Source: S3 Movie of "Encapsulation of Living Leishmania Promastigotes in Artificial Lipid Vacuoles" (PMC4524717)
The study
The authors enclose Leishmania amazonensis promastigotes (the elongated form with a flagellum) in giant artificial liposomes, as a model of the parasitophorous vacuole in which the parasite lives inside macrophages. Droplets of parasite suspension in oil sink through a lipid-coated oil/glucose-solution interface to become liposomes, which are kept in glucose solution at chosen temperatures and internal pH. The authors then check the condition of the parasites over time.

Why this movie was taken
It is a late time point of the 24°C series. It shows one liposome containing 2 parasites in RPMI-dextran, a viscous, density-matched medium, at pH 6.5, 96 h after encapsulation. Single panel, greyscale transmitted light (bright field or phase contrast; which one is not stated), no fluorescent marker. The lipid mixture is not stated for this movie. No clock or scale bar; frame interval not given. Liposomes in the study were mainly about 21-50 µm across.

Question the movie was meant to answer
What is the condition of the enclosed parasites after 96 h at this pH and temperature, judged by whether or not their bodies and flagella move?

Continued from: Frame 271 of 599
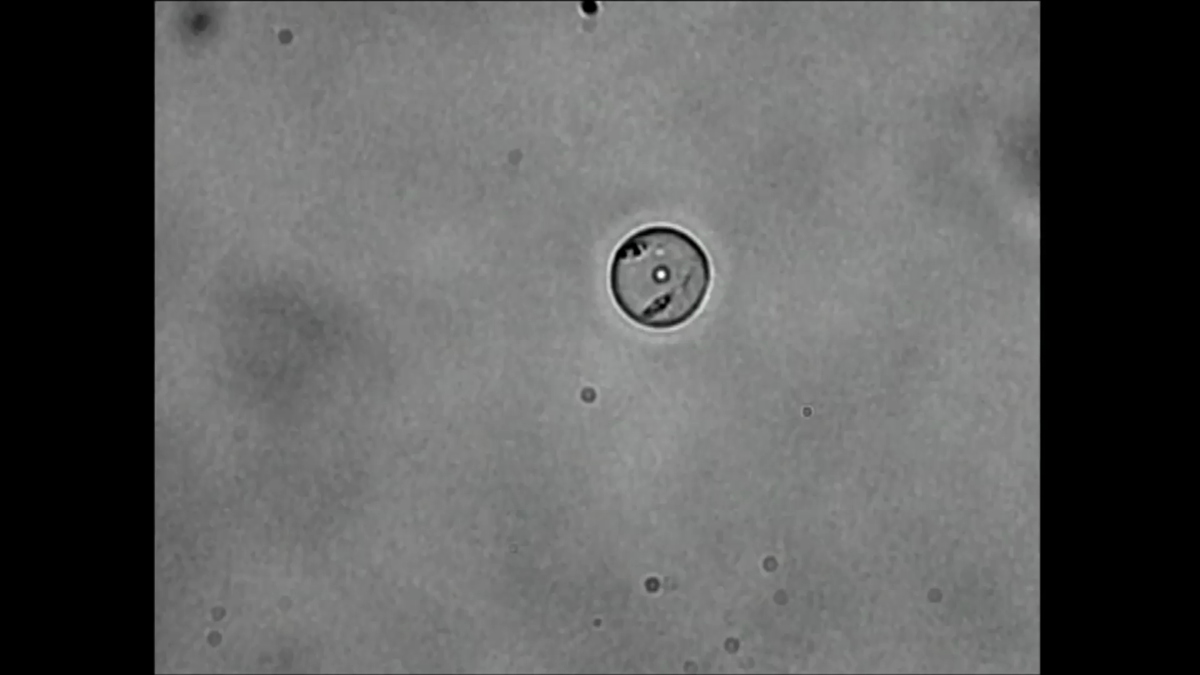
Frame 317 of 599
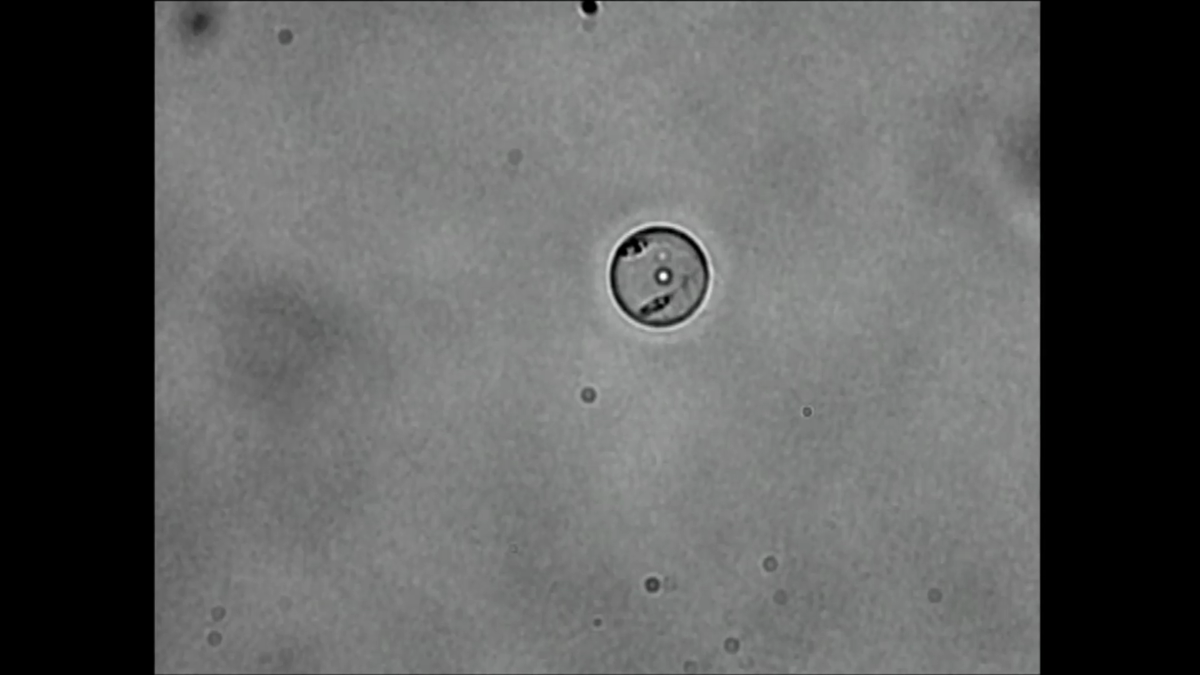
The free promastigote turns a little further, but the clumped parasite hardly turns with it, so the shared rotation I proposed at frame 271 has slowed or no longer accounts for this motion. The free spindle tilts slowly shallower, its wall-side end lifts slightly off the membrane, and the clump nearly keeps its place and shape. The two spheres drift a short way in the same general direction, toward the free cell's side, which suggests weak flow in the lumen that could also be nudging the parasite.

The probable flagellum changes more than the body: its long slanted line shortens into a fainter, hooked or forked streak near the wall. A bend would fit, but so would part of it leaving focus, and no wave travels along it. The free cell remains slender and the liposome sealed and round, but ATP-driven beating is still unproven in both parasites.

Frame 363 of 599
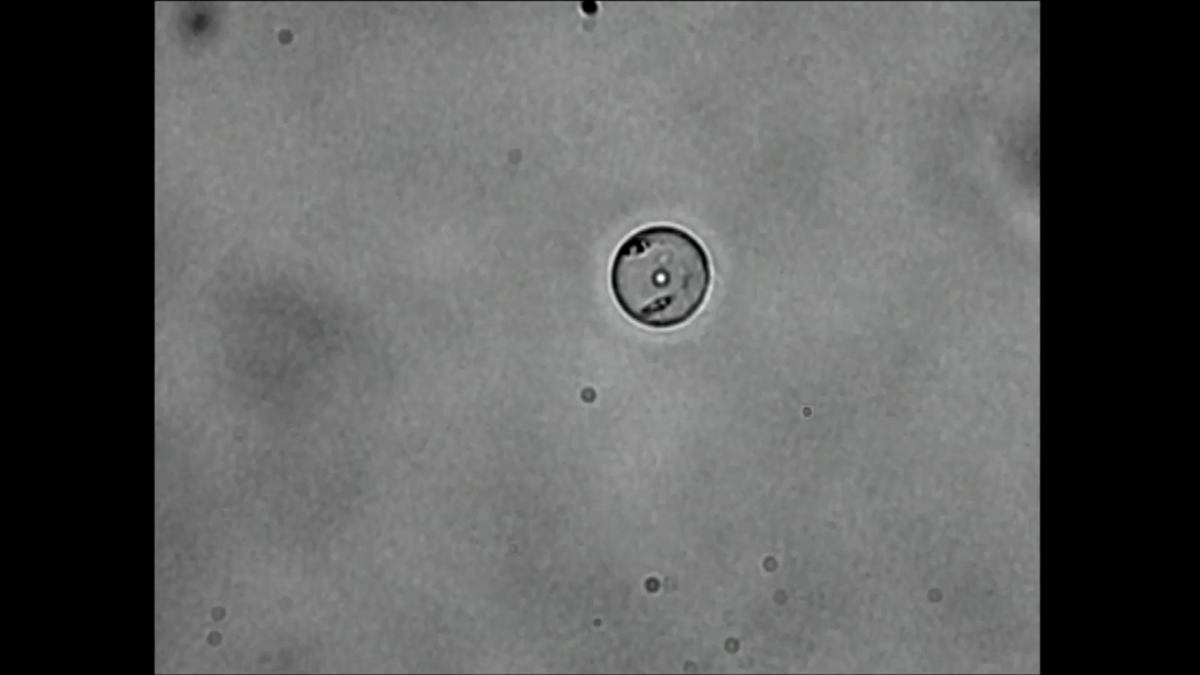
The free promastigote's flagellum probably moves while its body rests. The outer streak first lies slanted, then stands more upright and ends as a short, kinked mark. The spindle meanwhile keeps nearly the same angle and place beside the membrane, so passive turning of the whole cell explains this poorly. Axonemal bending fits better, but defocus or a loose flagellum drifting in the fluid could look similar, and no travelling wave shows ATP-driven beating.

The membrane on the flagellar side flattens in two brief dips while the streak is slanted, rounds out as the streak becomes upright, and then flattens again although the streak stays upright. The wall's shape therefore does not simply follow the flagellum. A slack bilayer undulating on its own, or rocking with the vesicle, accounts for this at least as well as a flagellum pushing it.

The central sphere drifts away from the flagellar side while the smaller one blurs but nearly keeps its place, which weakens the shared flow I suggested at frame 317; diffusion or uneven stirring is equally possible. The clumped parasite only follows the liposome's slight shift, showing no movement of its own.

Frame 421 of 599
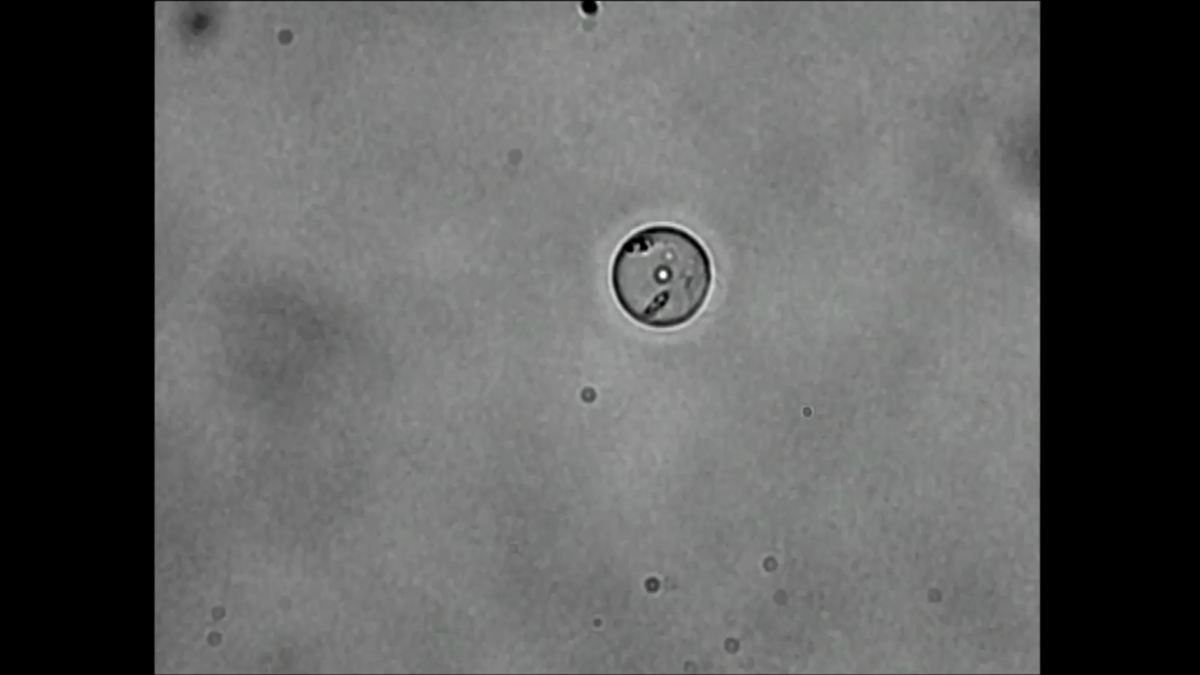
The free promastigote reverses a third time, swinging steeper about its wall-side end. Most of the turn comes early and then the spindle nearly holds its angle, with its inner tip now close to the central sphere. The clumped parasite shifts only slightly along the wall, in the opposite rotational sense, so a rigid roll of the liposome does not explain this turn. If the flagellum leaves the inner tip, as the earlier thin line suggested, a weak axonemal push there would swing that end while the rear rests against the bilayer. In other work, Leishmania turns on the spot with a slow, asymmetric beat that runs from flagellar base to tip (PMC7595685). Thermal wobble fits this swing less well than I allowed before: the body turns about 20° in some 40 frames by nearly unbroken steps, roughly four times what random turning should typically give, judging by how the sphere wanders in the same fluid.

The probable flagellum changes from a short kinked mark to a longer hook and then a forked streak, again without a travelling wave. The smaller sphere sharpens and drifts away from the free cell, and the central sphere shifts slightly that way too, so gentle fluid movement or diffusion remains possible. The spindle stays slender and intact; weak motility is favoured, but ATP-driven beating is not seen directly.

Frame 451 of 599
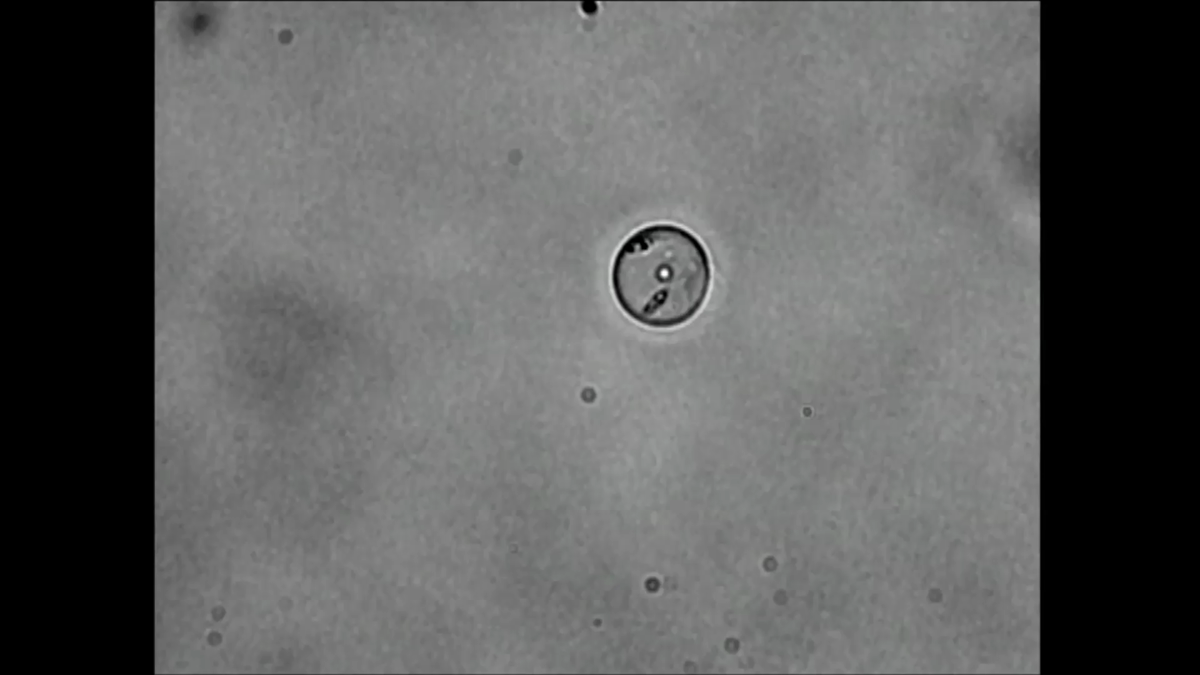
The free promastigote rests: after its third reversal the spindle holds its angle, and only its wall-side end seems to lift slightly from the membrane. The swing seen by frame 421 therefore did not build into sustained turning or swimming, as a vigorously beating flagellum would be expected to produce. Occasional weak strokes separated by rests fit this stop-and-go pattern.

The probable flagellum changes little while the body stays parked. Its forked streak remains dark and traceable almost to the end, keeping its place near the membrane. It looks diffuse only in the last frame, where the whole picture is refreshed by the video encoding, so that blur should not be read as movement of the axoneme. No wave travels along it. The smaller sphere also grows fainter while the spindle stays sharp, so drifting through focus is common among the loose contents.

The clumped parasite keeps its place and shape, adding no sign of motility. The free cell still looks structurally intact, but ATP-driven movement remains unproven in both.

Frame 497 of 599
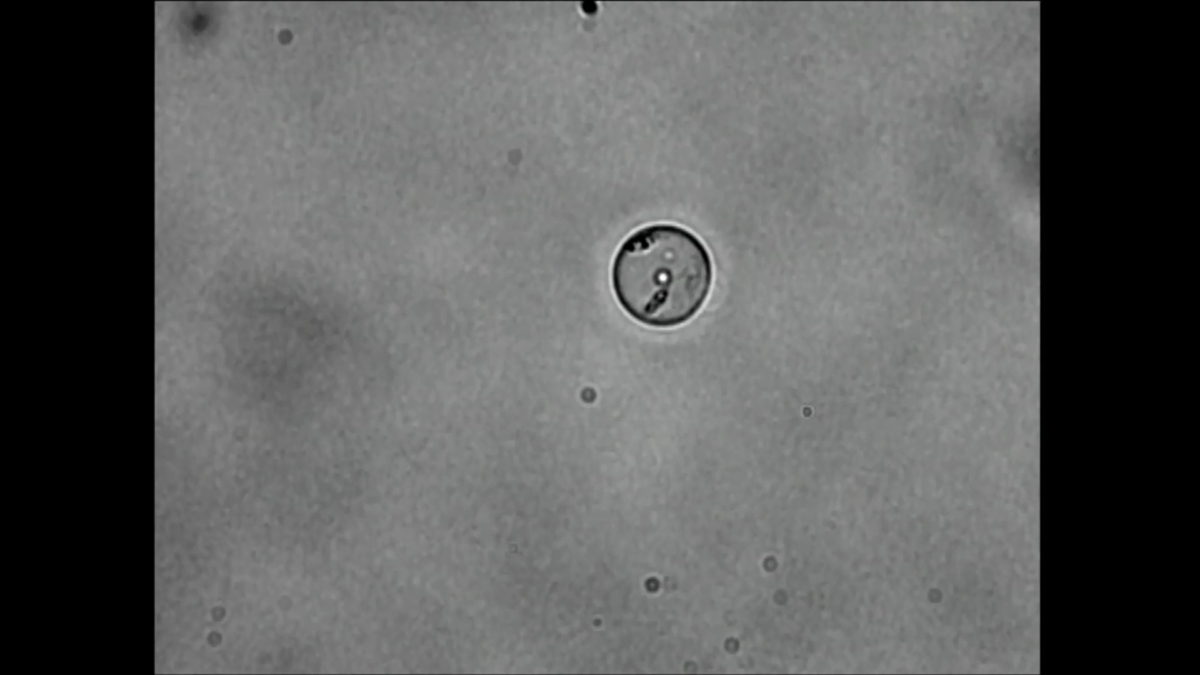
The free promastigote turns slightly steeper again, mostly in the second half of the interval, while its inner tip keeps almost the same place. The central sphere drifts toward that tip until the two nearly touch, and the smaller sphere shifts a little the same way. Weak flow, possibly stirred by the parasite, or simple diffusion could bring them together. If the flagellum does leave this tip, a strong beat should push the sphere about, and it shows no such jostling.

The probable flagellum soon shows a curved, hooked outer end near the membrane, keeps that hook for most of the interval, and then breaks into a fainter forked pattern. It stays in the same region throughout, as an attached flagellum would and a loose one drifting in the fluid would probably not. Its reshaping exceeds the body's small turn, favouring some flagellar flexing, but no travelling wave shows that dynein powers it.

The clumped parasite stays against the membrane with no movement of its own.

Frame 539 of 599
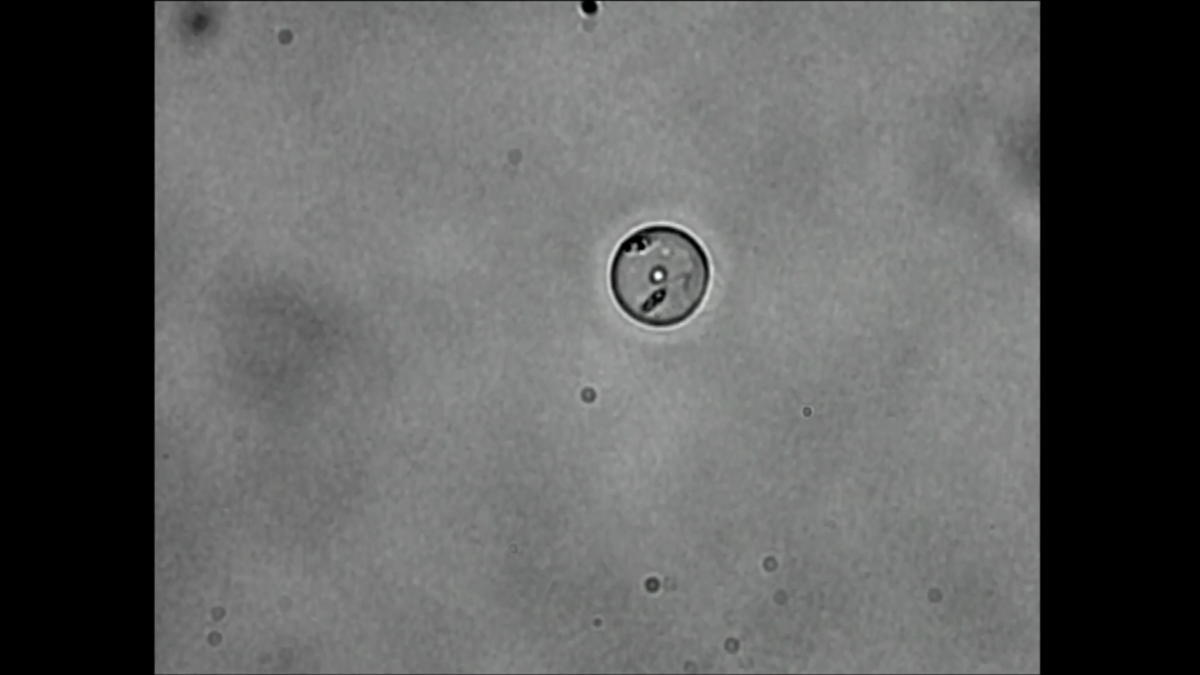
The free promastigote's flagellum can now be followed almost to its base, which strengthens the reading that it leaves the inner tip. The diffuse forked pattern resolves late in the interval into a thin line that starts near that tip, passes the central sphere and ends in a sharp hook near the membrane. This is probably one attached flagellum with a strongly bent outer part. The hook stays in the same region while its shape changes slowly, so weak axonemal flexing or a tilt into focus both fit, but a regular beat does not.

The body first sinks until its wall-side end touches the membrane, then lifts off and tilts shallower. This is another small reversal without net swimming, consistent with either feeble strokes or passive rocking. The central sphere separates slightly from the tip, so their near-contact did not last and the two are not stuck together.

The clumped parasite keeps almost the same place and shape against a membrane that is now close to round, so it gives no sign of movement of its own.

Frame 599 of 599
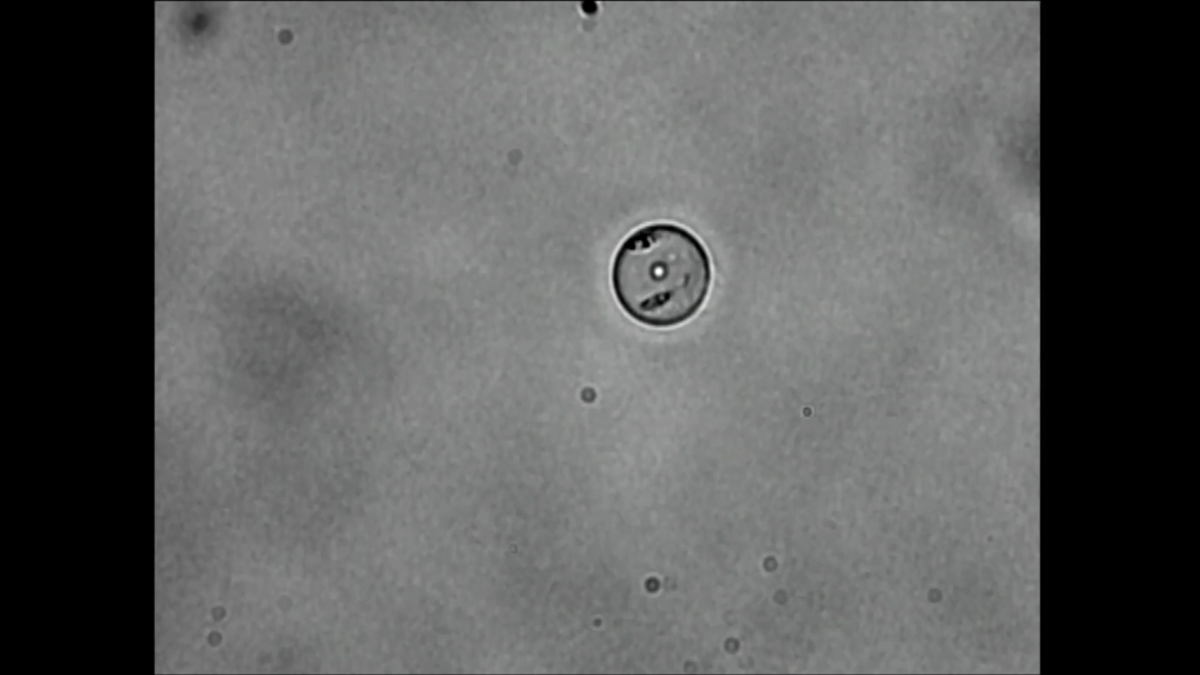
The free promastigote swings shallower again, mostly early in the interval, and lifts well clear of the membrane before settling back toward it. It ends with its flagellum bent sharply upright near the membrane. The clumped parasite creeps a few degrees along the wall in the same rotational sense mid-interval, and the smaller sphere follows that way near the end, but both move far less than the body tilts or at a different time. A passive turn can therefore explain only part of the swing. The outer flagellum stays in the same region as the cell's inner tip swings beneath it, and a thin line again joins the two. An attached flagellum flexing relative to its body fits best, though defocus hides parts of it.

After 96 h, the free parasite is still slender and repeatedly reorients, so it is probably alive but weakly motile. Its turns run on in one direction for tens of frames before reversing, unlike the random wandering of the spheres in the same fluid, so thermal wobble alone is an unlikely cause. With an unknown frame interval a fast beat could be missed. The clumped parasite has shown only passive-looking shifts; whether it is dead or merely still cannot be told.

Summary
Dynein motors in the promastigote's flagellum use ATP to bend the axoneme and propel the cell, so sustained beating would show working metabolism after 96 h in a sealed, unreplenished liposome. The membrane stayed closed throughout. Until about frame 263 it formed corners that came and went together on opposite sides; afterwards the one beside the clump was gone. One promastigote remained slender and granular. Its long axis turned shallower by frame 81, steeper until about 185, shallower until about 340, steeper by 421 and shallower again by 599, in swings of about 20-30°, pivoting near the membrane without swimming away. Its probable flagellum became traceable nearly to the inner tip by frame 539, and its outer part changed slowly in one region (181, 363, 599). The second parasite, probably the granular mass at the wall, crept about 20° around the membrane. The free cell drifted round the same way by a similar amount, so a slow turn of the liposome probably carried both. Spheres wandered as diffusing particles do. The movie has no clock, so real durations are unknown.

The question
The movie answers partly. The free parasite is probably alive but only weakly motile. Its turns keep one direction for tens of frames, and over such times are about twice as large as thermal turning predicted from the central sphere's diffusion. The sphere shows no such persistence, and neither does the clump's motion along the wall. This favours a torque from the cell, although flow, vesicle shape changes or an error in the thermal estimate are not excluded. Its flagellum reshapes (181, 363, 539), yet no wave travels and no swimming follows. In the study's 48 h movie at pH 5.5, flagella visibly take new wave shapes within a few frames; here the flagellum is fainter and partly out of focus, so a small beat could be missed, but vigorous beating is unlikely. The clumped parasite appears immotile. Stillness alone does not establish death, and a slender outline does not establish life.

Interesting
1. The free cell stays spindle-shaped with a probable long flagellum at 96 h. In L. infantum, warming combined with acidification produces amastigote-like forms (PMC2845110), so these mild conditions may not trigger the change; a dead cell held in shape by its subpellicular microtubules would look similar. The shape is clear, the cause uncertain. Stage-specific markers with a viability dye, across pH and temperature, would test this.

2. The clumped parasite stays at the wall for the whole movie. The corner in the membrane beside it (frames 81, 181) usually rose and fell with one on the opposite side and was lost near frame 264, so it need not mark adhesion. The parasite may adhere through surface glycoconjugates or merely rest on a slack bilayer. I am confident of the contact, not of adhesion. Labelled membrane, optical-tweezer pulling and parasite-free controls would help.

3. The free cell turns back and forth without travelling. In other work, Leishmania swims with a fast tip-to-base beat and rotates with a slower, asymmetric base-to-tip beat (PMC7595685). A cell low on ATP or confined by the wall might keep only such weak turning strokes. Confidence is low, because no wave is resolved. High-speed imaging focused on the flagellum, with killed parasites in the same medium as a control, would decide it.

